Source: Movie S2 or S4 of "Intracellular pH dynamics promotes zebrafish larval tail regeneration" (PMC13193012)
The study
The authors amputate the tails of zebrafish larvae, measure and perturb intracellular pH, including with EIPA, a drug that inhibits Na+/H+ exchangers, and test what this does to regeneration and to the cells taking part in it.

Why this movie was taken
To follow neutrophils after amputation in a living, anaesthetised 3-day-old Tg(mpx:dendra2); Tg(cdh1:cdh1-tdTomato) larva, in either 1% DMSO (vehicle control, S2) or 200 µM EIPA (S4). Neutrophils (mpx:dendra2) are orange to yellow; cell membranes (cdh1-tdTomato) are grey. Single panel, side view, with the amputated end of the tail at the right. Each frame is a maximum projection of a spinning-disk confocal stack, registered over time; one frame every 2 min, printed clock 00:00 to 03:58 (hh:mm). Filmed at room temperature, 21 to 23°C. Scale bar 50 µm.

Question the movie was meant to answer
How do neutrophils behave in the tail during the first 4 h after amputation, under this treatment?

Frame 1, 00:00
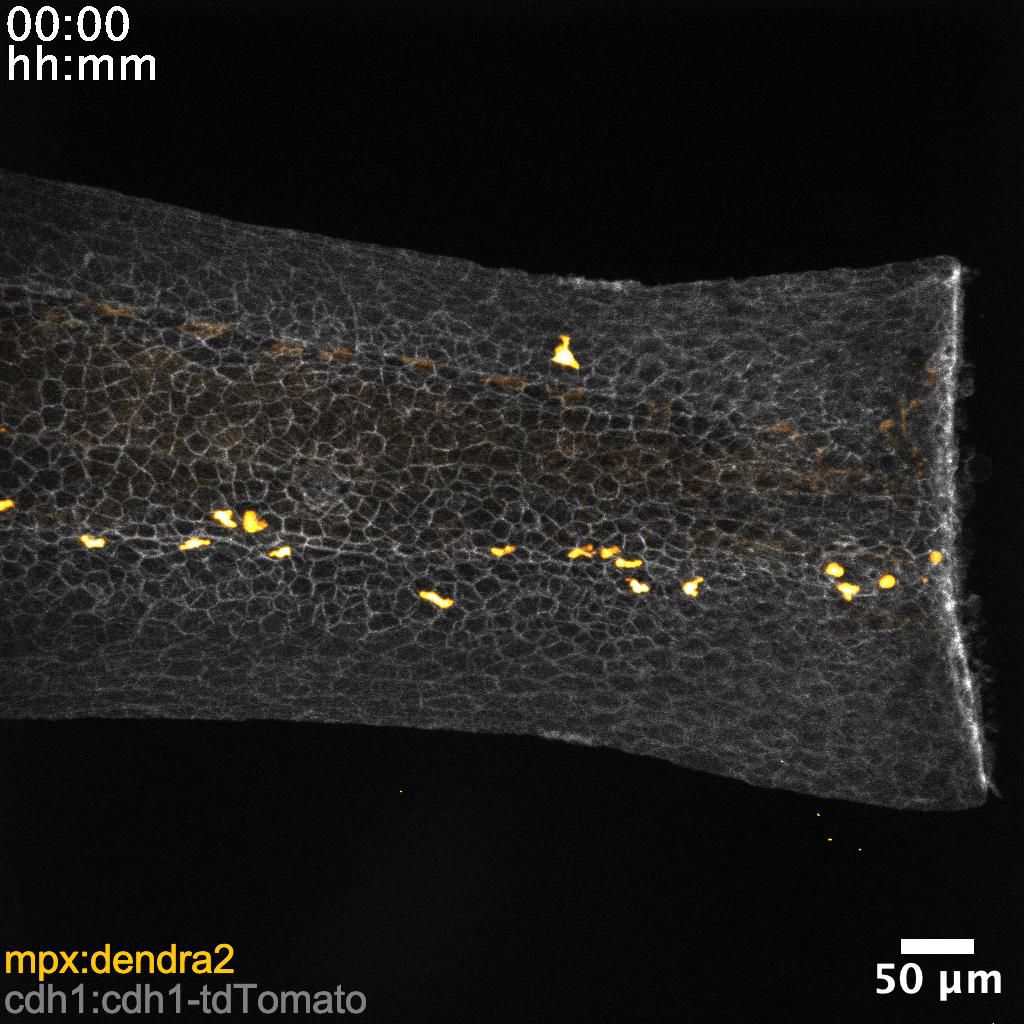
The larval tail is a two-layered, cadherin-bound epidermis wrapped around muscle, notochord and vessels, with neutrophils as its fast-moving innate defenders. At 3 days, many tail neutrophils normally sit in the caudal haematopoietic tissue beside the ventral vein. Other work shows that a cut releases cues such as hydrogen peroxide, chemokines and lipid mediators, which neutrophils follow by extending actin-rich fronts and contracting their rears. Na+/H+ exchangers export the acid made by active neutrophils and support polarity and migration, so EIPA could slow recruitment. This larva may have received either EIPA or vehicle, so its behaviour cannot yet be assigned to a drug effect.

At the start, neutrophils are mostly still in their resident position: about 17 of some 18 mpx:dendra2 cells lie along or near the ventral axial line. Four or five are already within about 100 µm of the cut, several of them rounded, and may have been there before injury or arrived before filming. One dorsal cell has a pointed extension, suggesting it is polarised. Cdh1-tdTomato is concentrated along the cut, probably where epidermal cells have bunched or folded as the wound contracts, while the epithelium behind remains a continuous sheet. The weak axial signal is probably autofluorescence, not neutrophils.

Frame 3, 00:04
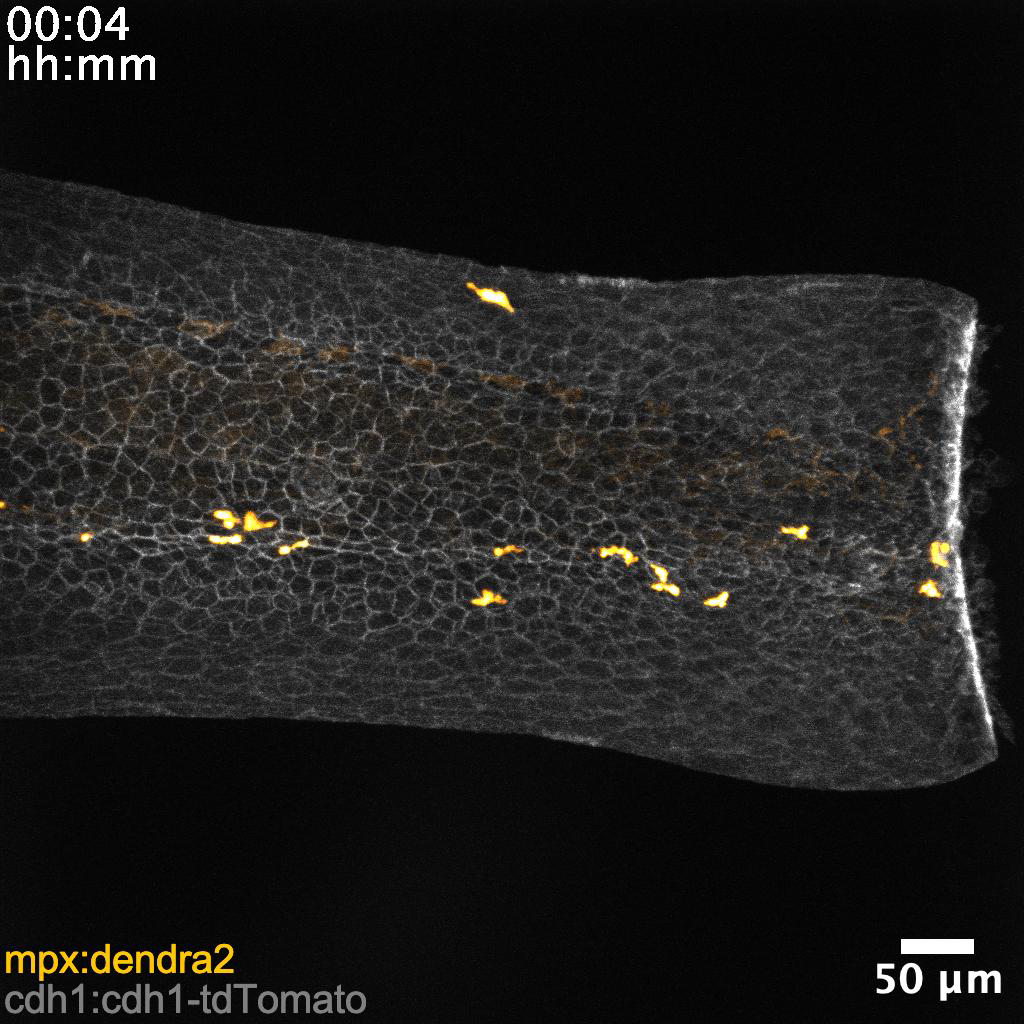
Neutrophils are already crawling fast, but they are not all heading for the wound. Two of the cells near the cut cover about 35 and 55 µm in 4 min and join the small round one already there, so three now sit just behind the edge. Most cells' rounded shape at the start was therefore not a sign of immobility. Several ventral cells further back move roughly 15 to 35 µm the same way while the tissue beneath them shifts by only 2 µm or less, which fits chemotaxis. However, one near-wound cell turns back, and the dorsal cell runs about 60 µm dorsally and away from the cut, so local cues or random patrolling probably compete with wound signals. Such speeds show that cell polarity and contraction work here, but do not identify the treatment.

The epidermis is narrowing the wound: the fin corners draw inward, shortening the cut edge by roughly 15%, and cdh1-tdTomato intensifies along it. Actomyosin contraction that bunches the edge cells probably drives this, although some tilting of the stump could contribute.

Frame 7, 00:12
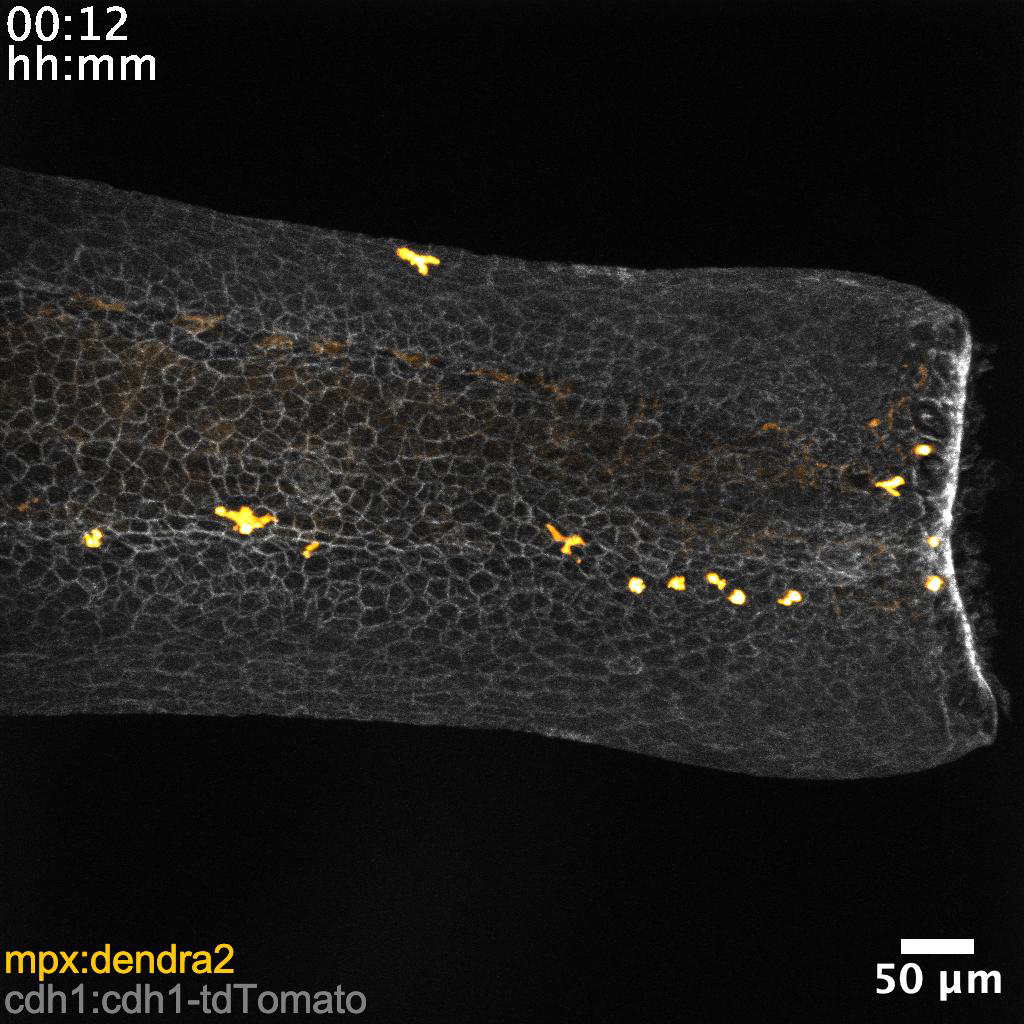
Recruitment is becoming more directed. The ventral neutrophils advance as a loose file, most gaining about 30 to 50 µm toward the cut in 8 min, with the leader at roughly 6 µm/min. The near-wound cell that had turned back reverses again by 00:08 and runs about 85 µm in 6 min, so its retreat was a brief reorientation. Four cells are now within about 50 µm of the edge. One of the first arrivals slides some 70 µm dorsally along the wound and then rounds up, so arrival need not mean stopping; it may be sampling damage cues along the edge. Several file cells also become compact while still advancing, so rounding here is not arrest.

The dorsal neutrophil keeps heading away, about 55 µm, then slows and branches, while the rear ventral cluster stays put, perhaps beyond the gradient's reach.

The epidermis contracts more slowly now. Rounded dark profiles appear just behind the dorsal half of the cut, possibly swollen cells or fluid-filled gaps.

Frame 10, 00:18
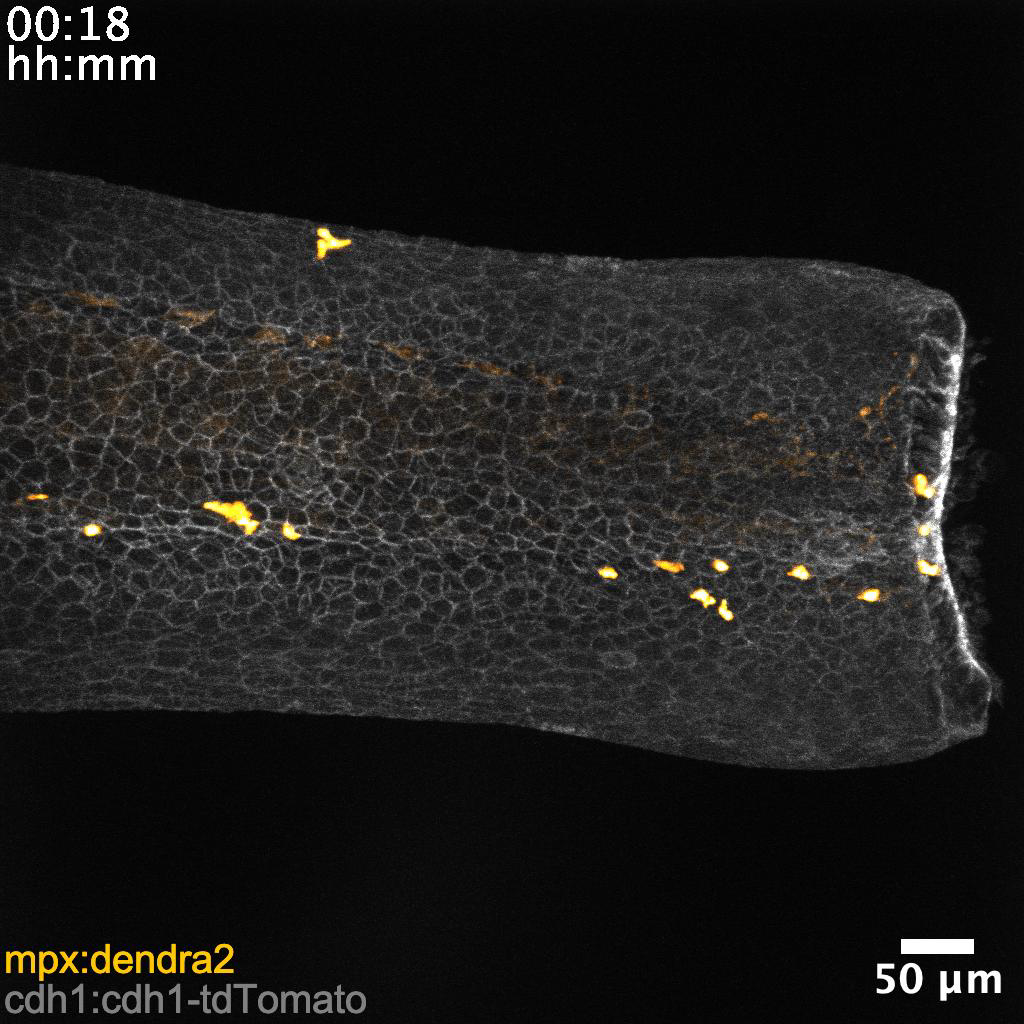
Recruitment is still going, now unevenly. The leading ventral neutrophil speeds up, crossing roughly 60 µm in 6 min, about half of it in the last 2 min, to stand about 50 µm from the cut. The next cell follows, while another mid-file stalls and drifts ventrally as a trailing cell catches up with it. Neighbours a few cell widths apart thus respond differently, probably to local signals or obstacles. The branched cell at the rear of the file resolves into two separately crawling neutrophils; two cells had met there by 00:08, so that shape was an overlap.

At the wound, the branched cell reaches the edge, rounds up and meets the earlier dorsal arrival; the pair now touches or overlaps. The two ventral bodies at the edge merely move with the tissue. One is a recent arrival, which fits retention; the other is the small round body present at the cut from the start, which may be an arrested or dying cell. Attraction between neutrophils, such as LTB4 relay, is possible but untested.

The dorsal cell retreats another 55 µm, so its slowing was temporary.

The edge barely shortens further, but the dark profiles behind it stretch perpendicular to the cut between cdh1-tdTomato-rich borders, suggesting elongated or folded epidermis under tension.

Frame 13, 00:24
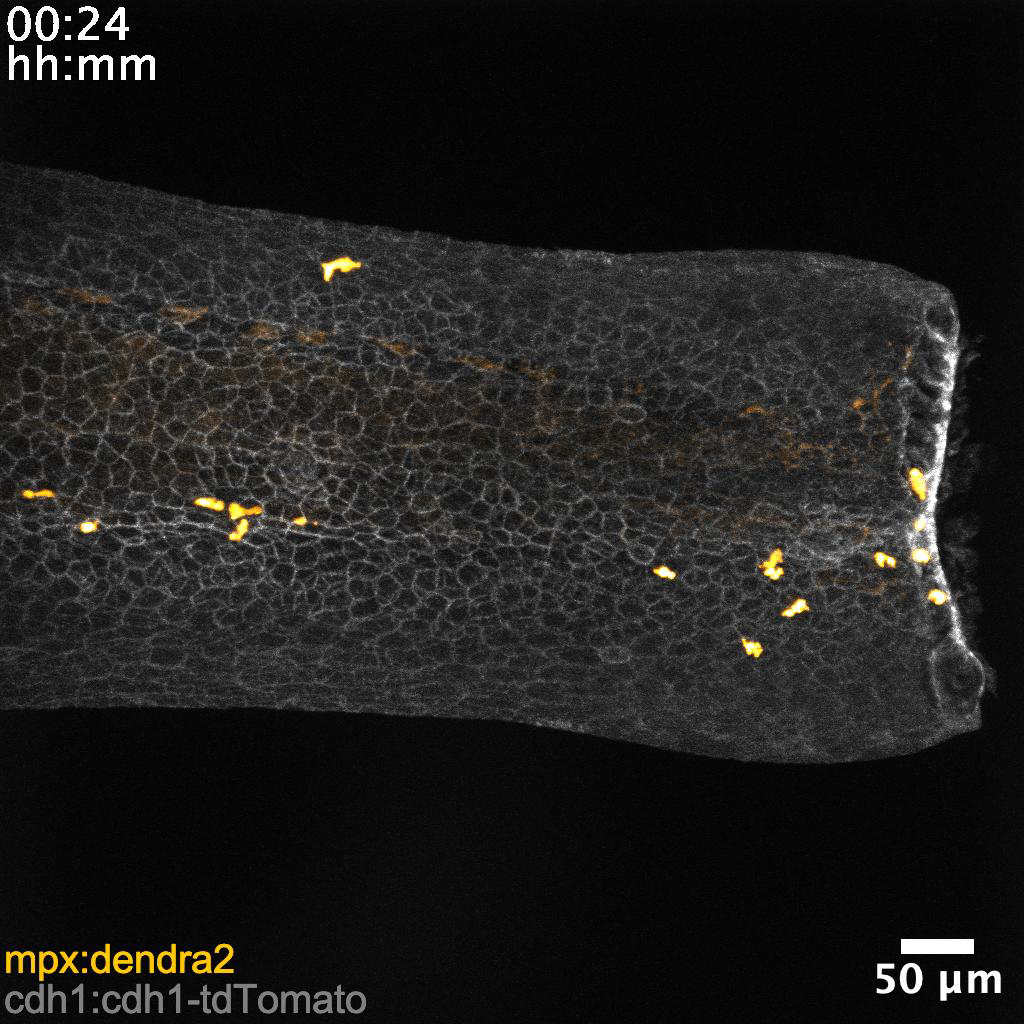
Recruitment is now delivering neutrophils to the edge. The lead ventral cell covers about 30 µm in 2 min, reaches the cut by 00:22 and stays, probably bringing the count there to five. The next cell advances nearly 60 µm to within about 30 µm of the edge. Behind it, the trailing cell catches its neighbour and the two move on in contact, compatible with LTB4-type relay or simply a shared path. The two ventral stragglers part: one turns woundward, the other drifts about 30 µm ventrally, so proximity does not ensure a shared heading.

At the cut, the touching pair separates by 00:20; one shuttles ventrally along the edge, then apparently returns. Retention therefore allows local patrolling, and that contact was transient.

The dorsal neutrophil stops retreating and moves ventrally. The rear cluster loosens into separate cells without net advance.

The ventral fin corner rounds into a cdh1-tdTomato-lined profile wider than one epidermal cell, probably a fold as the edge draws inward.

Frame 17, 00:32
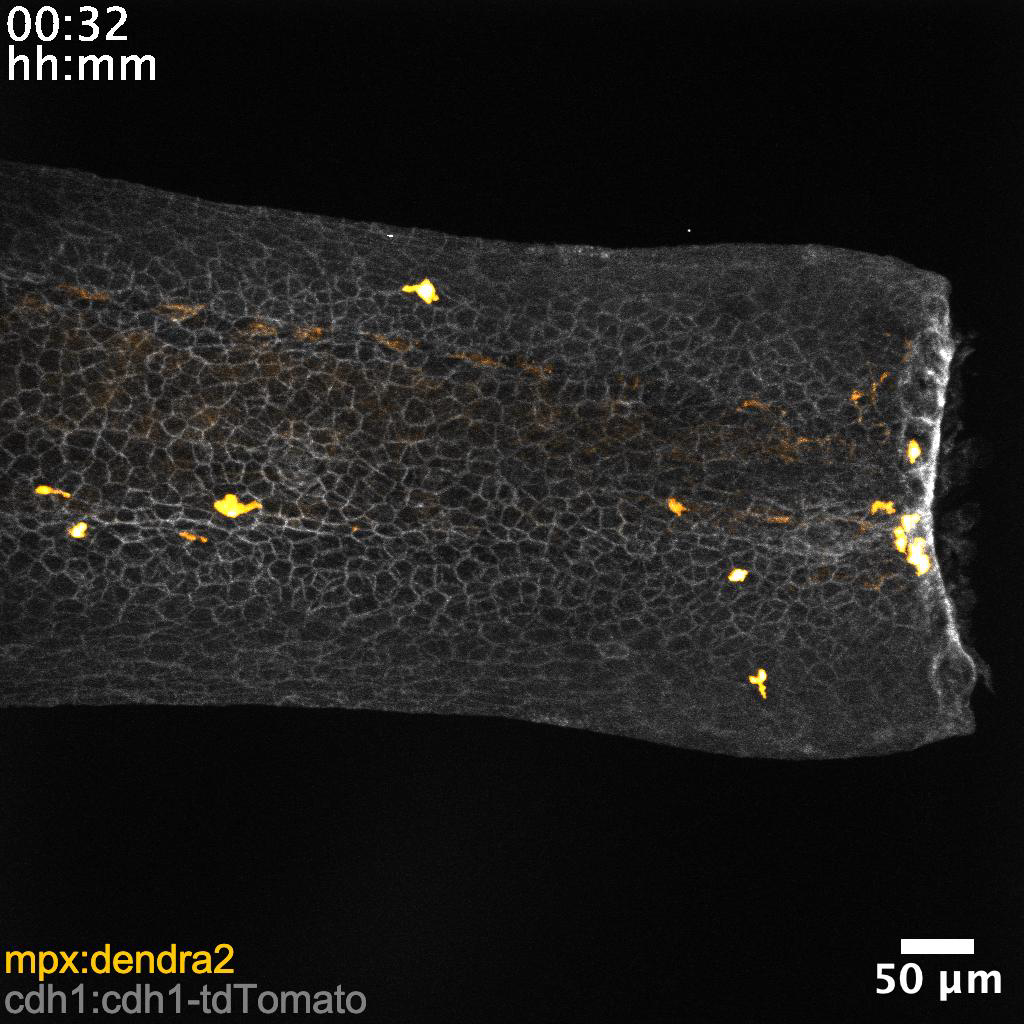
Recruitment now turns into clustering. The neutrophil that was just short of the cut arrives by 00:26, and the two file cells behind it follow by 00:30-00:32. Cells already at the edge converge on the same spot: the ventralmost shifts about 20 µm dorsally and one of the dorsal pair moves ventrally. About six or seven now pack just ventral to the midline, with one left dorsally. They gather around the small round mpx:dendra2 body that has not moved along the edge since filming began. In other larval tail wounds, swarms begin around a pioneer neutrophil that stops and rounds up (PMC8298094); this body could be such a cell, or only debris. Richer damage cues from the severed axial tissues could also focus them there.

Recruitment is not uniform. The contacting pair splits: one reaches the wound, the other turns back and retreats about 75 µm without having reached it, so contact did not commit both. The dorsal neutrophil reverses too, now running about 60 µm woundward, showing that its earlier retreat was not a fixed heading. The trailing file cell gains about 50 µm, while the ventral straggler still drifts away.

At the rear, two cells regroup, so their loosening was temporary. The epidermal edge barely changes.

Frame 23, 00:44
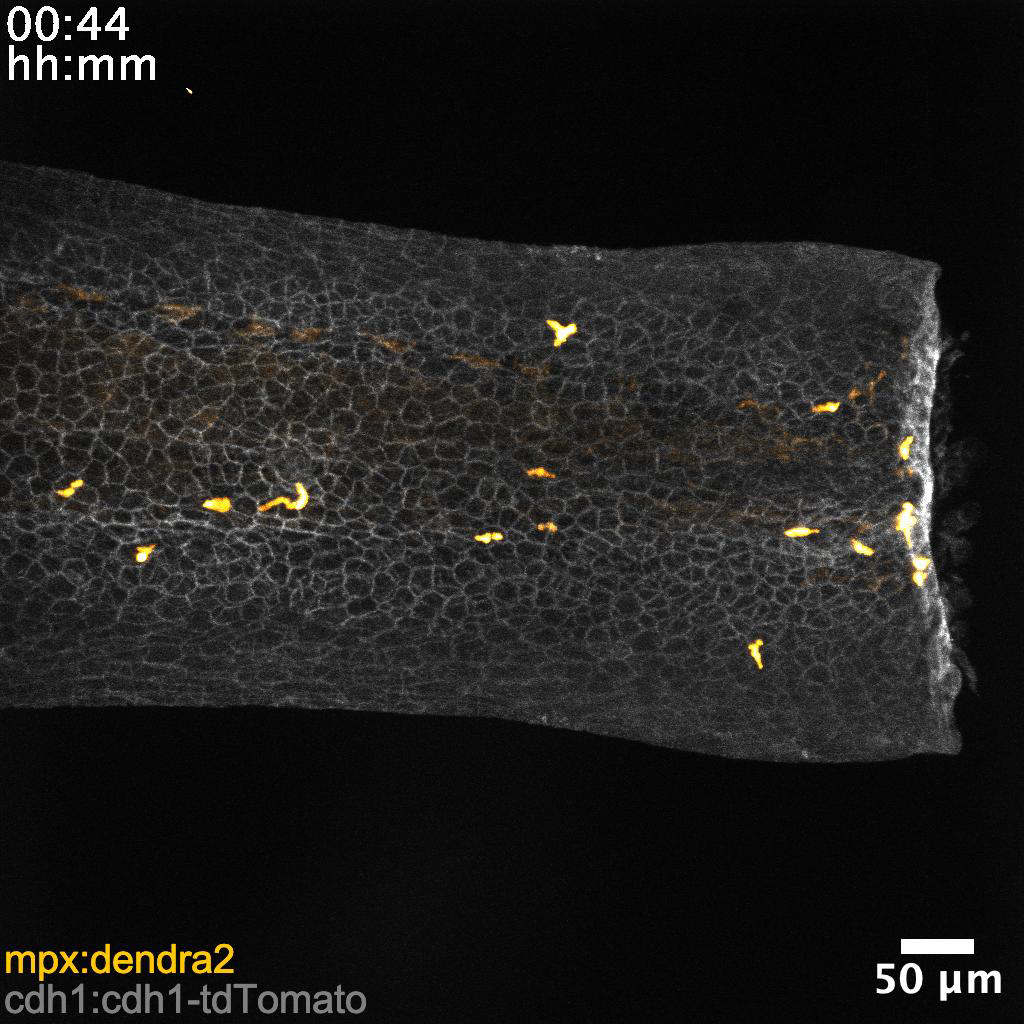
Neutrophils now leave the wound as well as arrive, so retention is only partial. By 00:36 one cluster member slides dorsally along the edge, as the established dorsal cell departs, ending about 70 µm behind the cut. A second leaves the cluster by 00:40 and meets the incoming file cell; they touch at 00:42, then separate, but which one emerges closer to the wound is unclear. About four or five neutrophils remain at the edge. This could reflect local patrolling, receptor desensitisation or early reverse migration.

Elsewhere, the retreating file cell goes another 90 µm away, while the dorsal neutrophil runs about 100 µm woundward. The ventral straggler finally turns dorsally. Another cell advances about 90 µm from behind, and one leaves the rear group in long, kinked form, so resident cells there are not permanently out of range.

The epidermal edge straightens and its ventral fold shrinks, suggesting that contraction has partly relaxed, though tilt could contribute.

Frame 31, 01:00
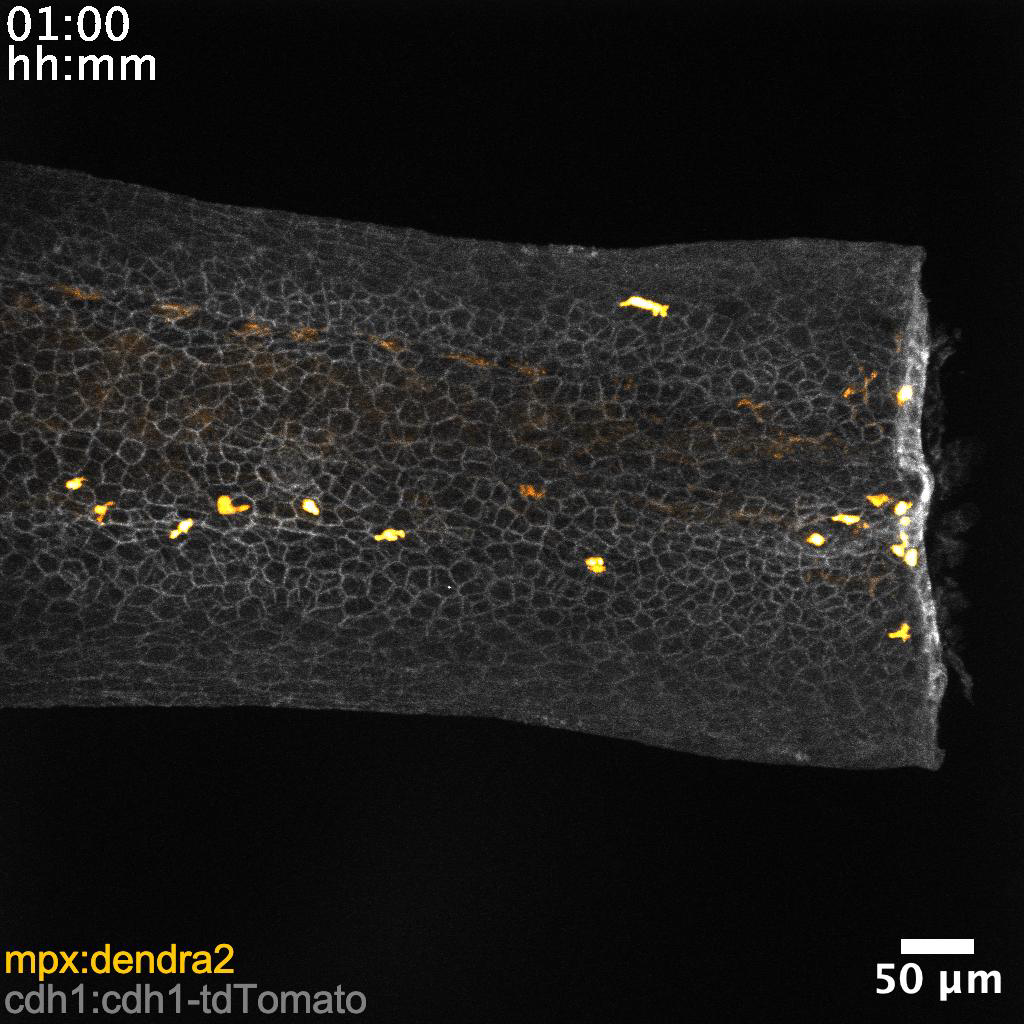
Neutrophils keep turning over at the wound rather than simply accumulating. The ventral straggler now commits to the wound and meets an edge cell that has been patrolling ventrally at 00:56. One of the two then rejoins the cluster by 00:58 and the other lies roughly 20 µm from the cut at 01:00; the contact hides which is which. Another edge cell shifts about 35 µm dorsally. The incoming file cell meets others behind the edge at 00:54; three then spread inland, the rearmost about 75 µm from the cut, leaving three or four in the central cluster. The departing dorsal cell retreats another 80 µm, resembling reverse migration, but cannot be identified after 00:54. It may have left the imaged depth.

At the rear, the kinked "single" cell separates into two, so it was probably an overlap. One advances about 55 µm, while most neighbours progress little, suggesting uneven responsiveness. A large, compact neutrophil shows on the ventral axis at 00:52 only, too briefly for crawling; blood flow may have carried it.

The epidermal edge lengthens by roughly 5% and draws back slightly, supporting relaxation, with tilt still possible. A cdh1-tdTomato-lined loop bulges at the axis, perhaps where severed axial tissue pushes outward.

